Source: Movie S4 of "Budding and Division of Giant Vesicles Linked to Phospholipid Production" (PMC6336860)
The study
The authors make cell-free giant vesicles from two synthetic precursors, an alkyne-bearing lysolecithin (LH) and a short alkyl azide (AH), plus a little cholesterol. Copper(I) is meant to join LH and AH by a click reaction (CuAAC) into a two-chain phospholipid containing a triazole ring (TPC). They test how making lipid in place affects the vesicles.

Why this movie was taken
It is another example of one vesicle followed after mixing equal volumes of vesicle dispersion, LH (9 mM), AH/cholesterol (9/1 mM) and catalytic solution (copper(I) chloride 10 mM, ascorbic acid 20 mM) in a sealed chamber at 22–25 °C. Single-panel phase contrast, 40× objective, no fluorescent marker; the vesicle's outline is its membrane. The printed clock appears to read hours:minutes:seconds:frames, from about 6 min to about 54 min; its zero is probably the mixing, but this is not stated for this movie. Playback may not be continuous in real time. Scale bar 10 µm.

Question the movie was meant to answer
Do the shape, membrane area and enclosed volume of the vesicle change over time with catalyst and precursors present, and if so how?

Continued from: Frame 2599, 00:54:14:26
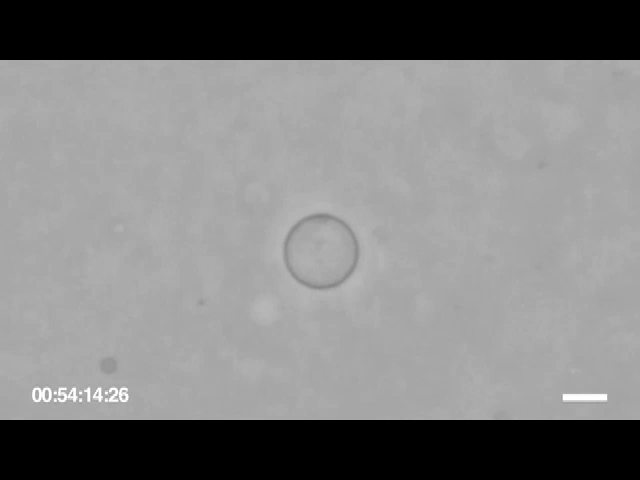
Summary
This giant vesicle is shaped by bilayer area, enclosed volume and membrane tension, with no proteins. LH and AH can enter its membrane, and copper(I) should join them into better-retained TPC, but no chemistry is visible here. At 6 min the vesicle is a smooth sphere 16.7 µm across. Near 12:00 a loose strand leaves its surface and a faint cap comes to stand out there within about ten seconds. At 35 min a narrower bulge stands on another side over a gap in the strong contour, and the body has narrowed to 16.3 µm. By 46 min there is a bud about 4.5-5 µm across and the body is 16.1 µm. The likeliest reading is an inner bilayer protruding through opened outer ones. The neck narrows at 46:10 but is open again at 48:56. Between 48:58 and 48:59 it closes; the bud then appears as a faint daughter outside an unbroken contour, moves round the rim independently of it, and returns almost to contact by 49:18. At 54 min the vesicle is a closed sphere 16.1 µm across, with a faint daughter-sized body some 3 µm away. Release is well supported, though an invisible tether and the unseen last minutes leave the final parting unproven.

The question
The movie answers partly. Shape changes clearly: sphere, cap, bud, sphere. The body does not grow but shrinks, from 16.7 to 16.1 µm, about 6% of its area and 9% of its volume, against a scatter of 0.02-0.05 µm. Body plus bud at 46 min carry about the starting area, within a few percent, but about 7% less volume. The area missing from the mother at the end equals one sphere of 4-4.5 µm, about the daughter's size. Budding was therefore affordable by losing water at roughly constant area, which agrees with the general rule that fission generally follows volume loss (PMC9224789). Net new membrane is not shown, though synthesis balanced by loss, or hidden in inner layers, is possible. In two companion movies under catalyst and precursors the mothers also narrow, by about 6% and 20%, but with larger daughters, so visible area there rises by roughly 15% and 30%. Without a no-copper control, TPC synthesis cannot be credited: added lysolipid alone can drive budding in other vesicles by expanding the outer leaflet (PMC10598287).

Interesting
The outgrowth is much fainter than the body and emerges through an interrupted contour, here and in the companion movies. Outer bilayers may act as a perforated shell whose rim makes the neck. I am moderately confident; a membrane domain is the main alternative. Confocal imaging with a membrane dye should show stepwise intensity between body and bud, and a domain-selective dye would test the alternative.

The cap appears within seconds, yet the body narrows too little to fill it, so it may partly have turned into profile; the bud then rounds over tens of minutes while the body loses volume. Osmotic imbalance, leakage or asymmetric lipid insertion could drive this. I have low to moderate confidence, because much time is unseen. Continuous recording with copper, LH or AH omitted singly, at matched osmolarity, would separate these causes.

A thickened patch flanks the bud's mouth at 48:56, and a similar one lies on the closed contour at 54 min, possibly membrane gathered at the resealed opening. Confidence is low. A lumen dye with bleaching of the bud would show when the neck stops exchanging contents, and three-dimensional tracking of the daughter would test for a tether.

